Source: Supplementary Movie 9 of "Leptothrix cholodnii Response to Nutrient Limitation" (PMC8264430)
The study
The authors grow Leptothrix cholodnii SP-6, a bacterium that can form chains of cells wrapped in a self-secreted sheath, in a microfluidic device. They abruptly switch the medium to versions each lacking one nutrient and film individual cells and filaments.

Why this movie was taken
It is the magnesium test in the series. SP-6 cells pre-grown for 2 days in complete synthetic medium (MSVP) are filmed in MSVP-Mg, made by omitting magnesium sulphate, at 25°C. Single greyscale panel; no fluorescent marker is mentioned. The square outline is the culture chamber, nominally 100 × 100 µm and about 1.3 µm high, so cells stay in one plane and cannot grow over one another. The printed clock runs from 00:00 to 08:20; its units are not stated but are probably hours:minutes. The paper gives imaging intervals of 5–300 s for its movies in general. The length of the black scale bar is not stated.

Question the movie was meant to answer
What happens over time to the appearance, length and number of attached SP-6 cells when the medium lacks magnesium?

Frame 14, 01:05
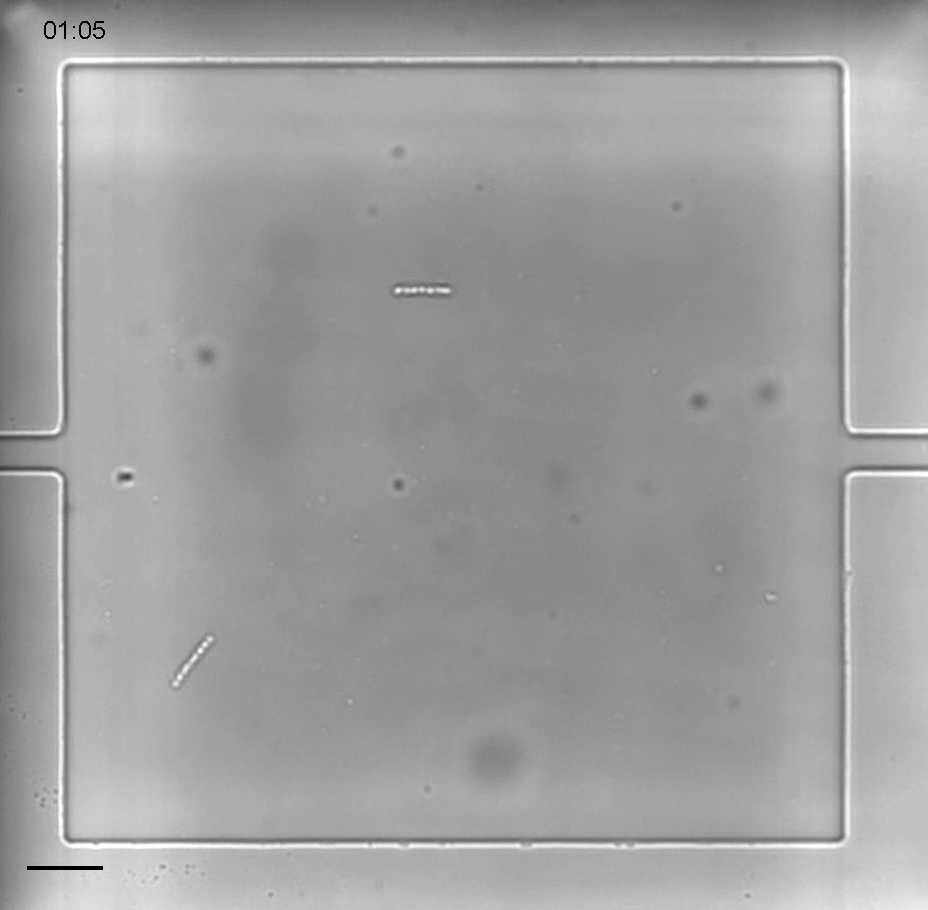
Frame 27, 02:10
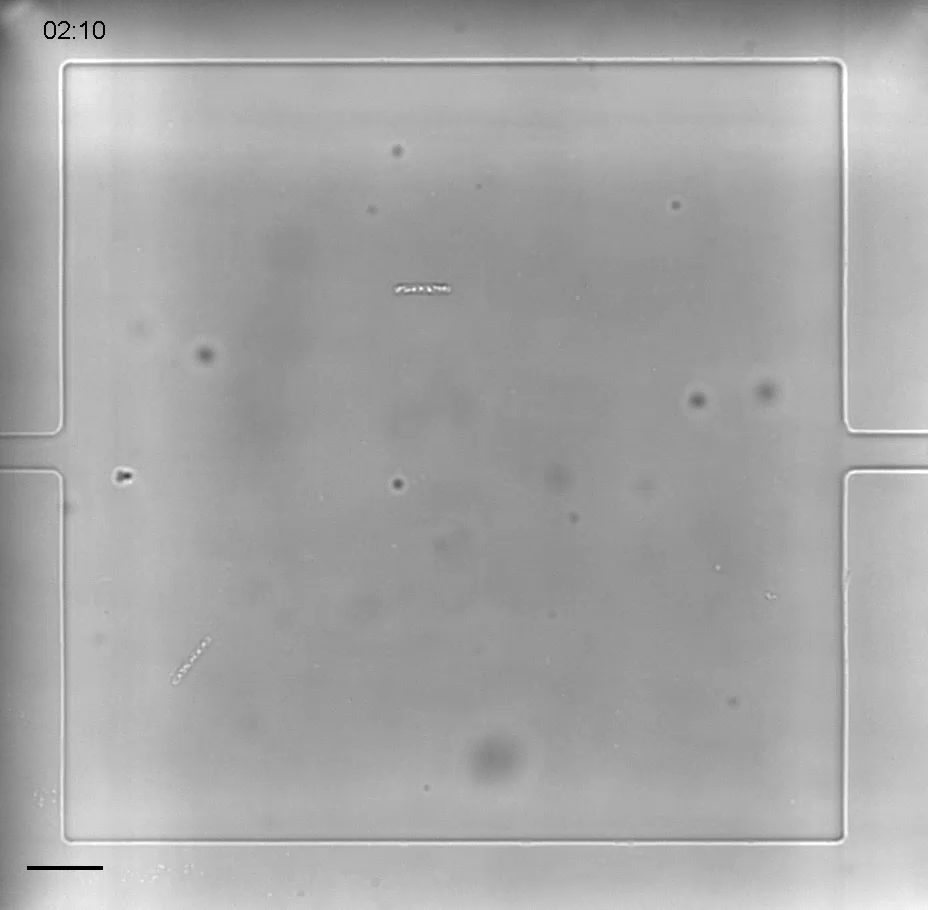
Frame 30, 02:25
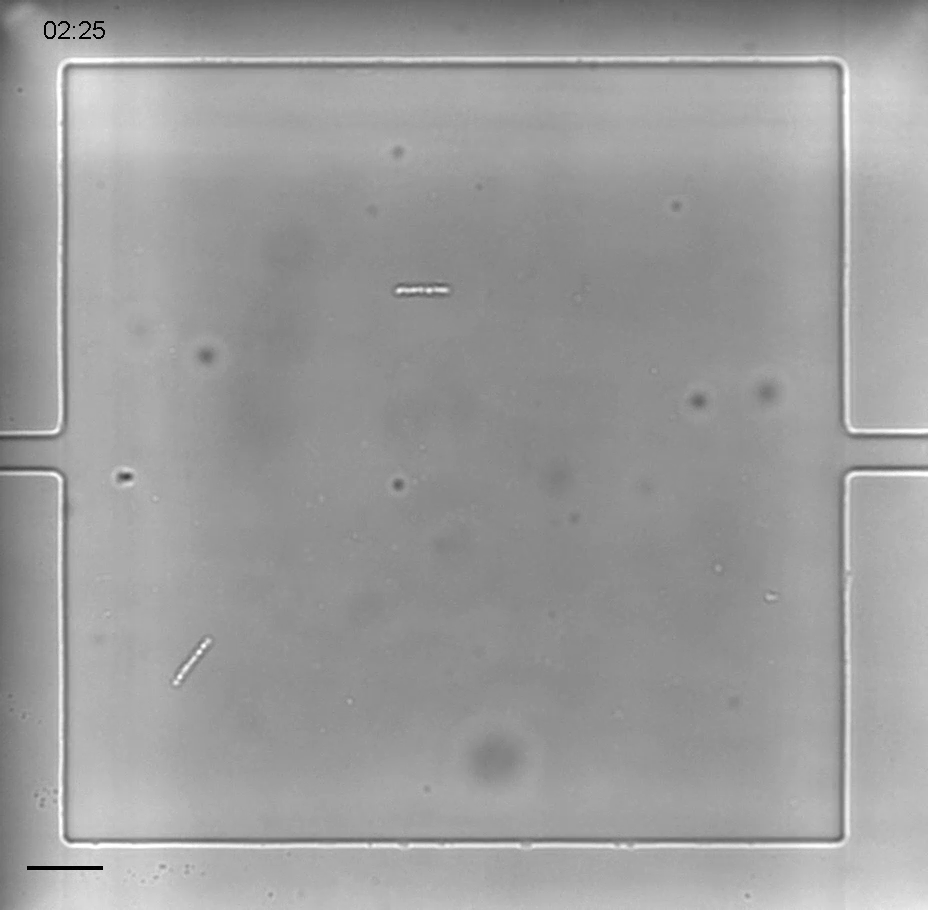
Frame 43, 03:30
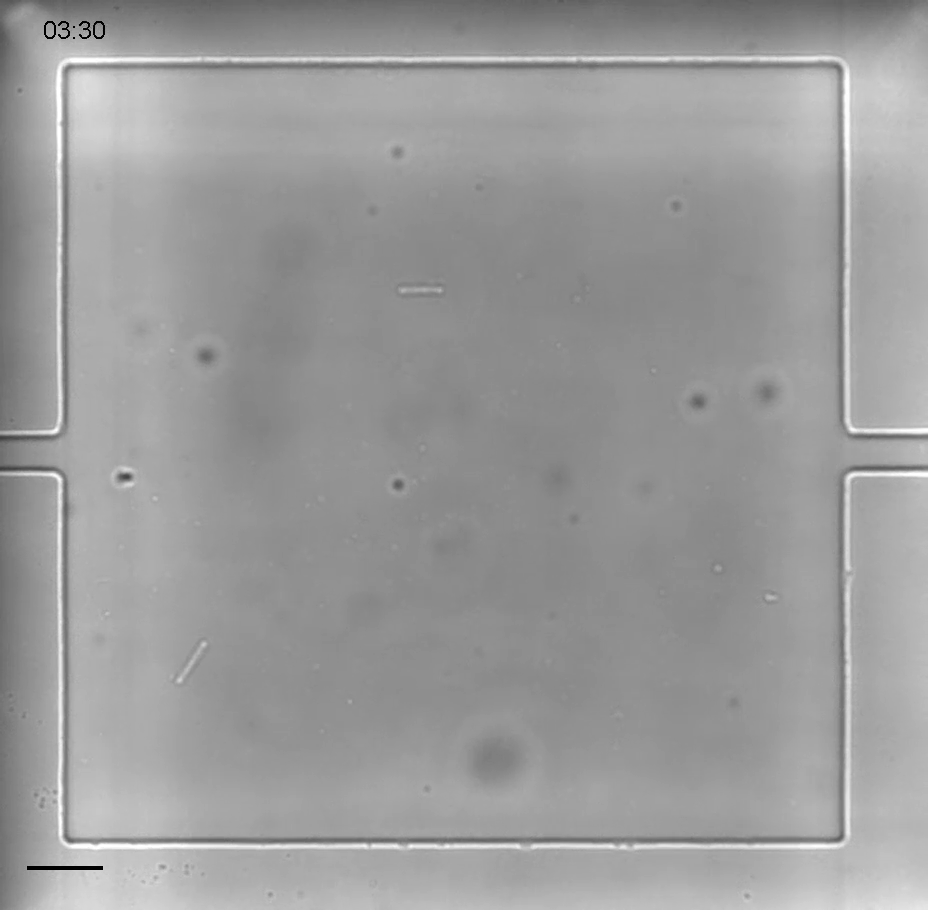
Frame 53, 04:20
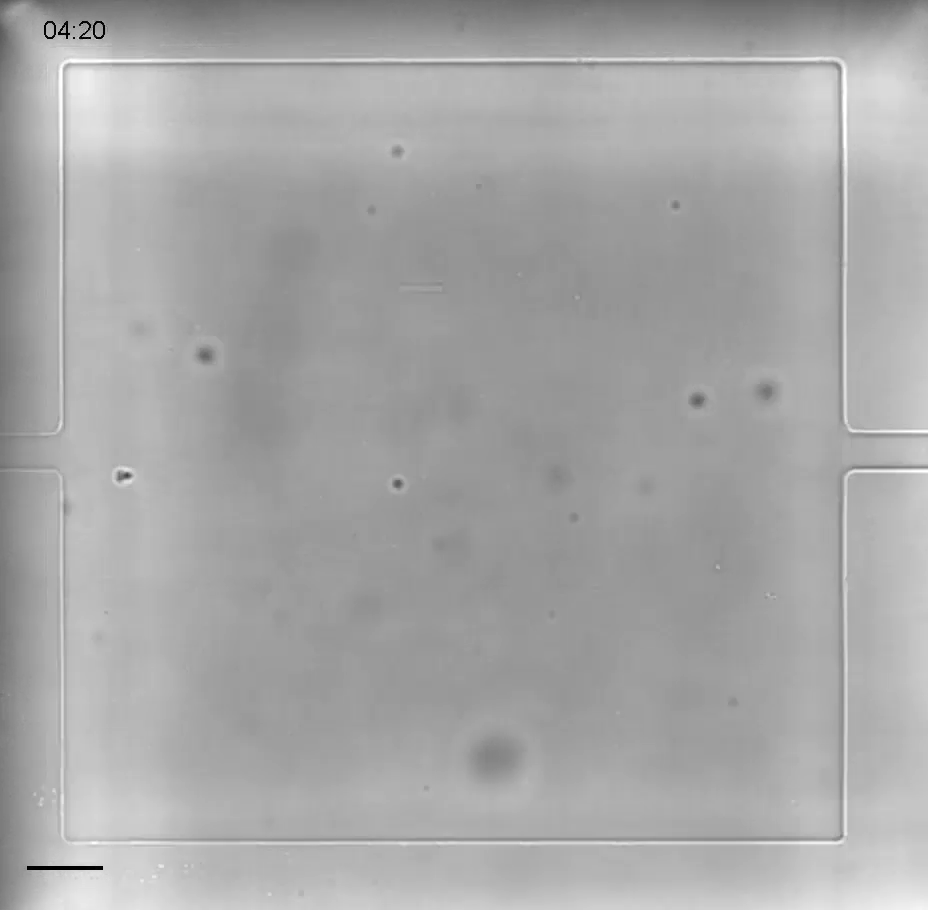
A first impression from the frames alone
Two well-separated SP-6 rods collapse within the same five-minute interval. The notes record both rods still beaded and bright at 02:35 and both pale and shorter at 02:40. The sheets confirm beaded rods at 02:35 and pale ones at 02:50, with chamber walls and specks steady. The upper rod stopped lengthening and began shrinking earlier than the lower, so two independent clocks ending together would be a notable coincidence. Either a shared disturbance (pressure, medium composition, temperature, light dose) tipped weakened cells, or both reached the same failure point. With only two rods, chance is not excluded.

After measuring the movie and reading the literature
Two magnesium-starved bacteria fade almost together
In the one chamber filmed without magnesium, both attached bacterial rods (2 of 2) shortened and turned into pale ghosts at nearly the same time, but two rods cannot show whether this was a shared starvation clock, a shared disturbance or coincidence.

Two things must be said first. The finding rests on two rods in one chamber of one movie, and the test that would decide its cause, lysis times from many rods on a logged chip, cannot be run on the available material. What follows is a firm observation with an untested cause.

Both attached rods (2 of 2) keep a bright, beaded interior until 02:35 and are pale and shorter at 02:40. The chamber wall is equally sharp in the two frames and the image hardly moves. Focus flickers at other times, but those flickers dim the walls too and reverse; this change does not. The upper rod loses 10% of its length in that interval and the lower 6%. Rod-shaped ghosts remain to the end.

The event is neither the start of the trouble nor strictly simultaneous. The upper rod was longest at about 00:50, the lower at about 01:20. Both then shrank slowly, and both shrank faster from some point between 02:05 and 02:20, falling one to three pixels short of their earlier trend. At 02:35 the lower rod was already fading, well outside its normal variation, while the upper was not. So 'within the same five minutes' is close, but the lower rod started first.

Why? The paper already says that cells without magnesium lyse within a few hours of attachment, citing this movie. Two rods given the same medium together may simply run down on similar schedules (about 50%). Chance agreement (about 28%) and a shared, invisible disturbance such as a change of medium or temperature (about 20%) both remain open. The staggered fading speaks mildly against a sudden jolt; the shared onset of faster shrinkage speaks mildly for a disturbance; the 25-minute difference in growth arrest speaks against tightly matched clocks. Lysis is inferred from lost brightness, without a dye.

By eye, rods in four other movies did not pale together, but only two control rods gave clean numbers. These were separate runs, so they do not exclude a one-off disturbance here. Paired dips in the carbon-and-calcium-free movie follow focus and recover.

Figures 1-5 contain no magnesium panel. Supplementary Figure 8, which does, could not be opened. Earlier work on Leptothrix found ion leakage over 30-90 minutes during autolysis, and that calcium, not magnesium, protected in acid buffer; an E. coli envelope mutant dies in spent medium unless magnesium is added. What is left as new is a timing detail in two rods: real, mostly ordinary, and worth a simple count in more chambers.

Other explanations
1. Chance agreement of loosely timed lysis, about 28%. For: n = 2, pair noticed after the fact; by my calculation agreement within 5 min has about 14% probability if each time has an SD of 20 min, about 5% if 1 h. Against: both also quicken their shrinkage within the same 15 min (2 of 2), although those events are not independent of the collapse.

2. Shared disturbance (medium or osmotic change, pressure, temperature, light), about 20%. For: both rods quicken their shrinkage in the same 15 min, then collapse within about one interval. Against: nothing else changes at 02:35-02:40 (background 141.1 to 141.2, walls and specks steady); the lower rod is already fading when the upper is not; the focus excursion at frame 27 has harmless precedents. A chemical or thermal change would not be visible, so not excluded.

3. The first rod to fail kills the second, about 1%. For: the lower leads. Against: they are about 56 µm apart and the upper was already shrinking.

4. Focus, codec or display artefact, about 1%. Against: equal wall focus, permanent change, length lost as well as contrast.

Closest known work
Nearest: PMC8264430 (source, opened). Same movie, same lysis without Mg. Left as new: the near-coincidence of 2 of 2 rods, the slow then faster shrinkage before the drop, and the lower rod's lead.

PMC4381217 (opened): Leptothrix OUMS1 autolyses in ultrapure water or pH 6.0 buffer, leaking K+ and Ca2+ over 30-90 min; SP-6 also autolyses in ultrapure water. Against a simple Mg-protection story: in the pH 6.0 assay CaCl2 suppressed autolysis but MgSO4 did not. Bulk data, different stress.

PMC10504340 (opened): E. coli without BamD lyses in spent medium, prevented by Mg2+; outer membrane fails before or with the inner one. Similar envelope failure; a mutant of another species.

PMC10865782 (opened): phage lambda lysis leaves less refractile rod-shaped ghosts. Same appearance, different cause.

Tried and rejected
Focus loss: rejected. Stage jump or splice: rejected. Codec keyframe: noise rises at frame 31 but both rods persist through frames 31-32. First length routine failed on the lower rod (67-74 px when dim or defocused) and was replaced, which still misreads that rod at frame 89. The automatic whole-chamber drop detector gave false drops in three non-MSVP movies and missed the true event in the main one; not used. Empty or unclear control boxes discarded. Video_12's paired dips look like a control against the finding but track wall focus. Searches for synchronous lysis on Mg removal found no direct match; they covered open-access titles and abstracts only.

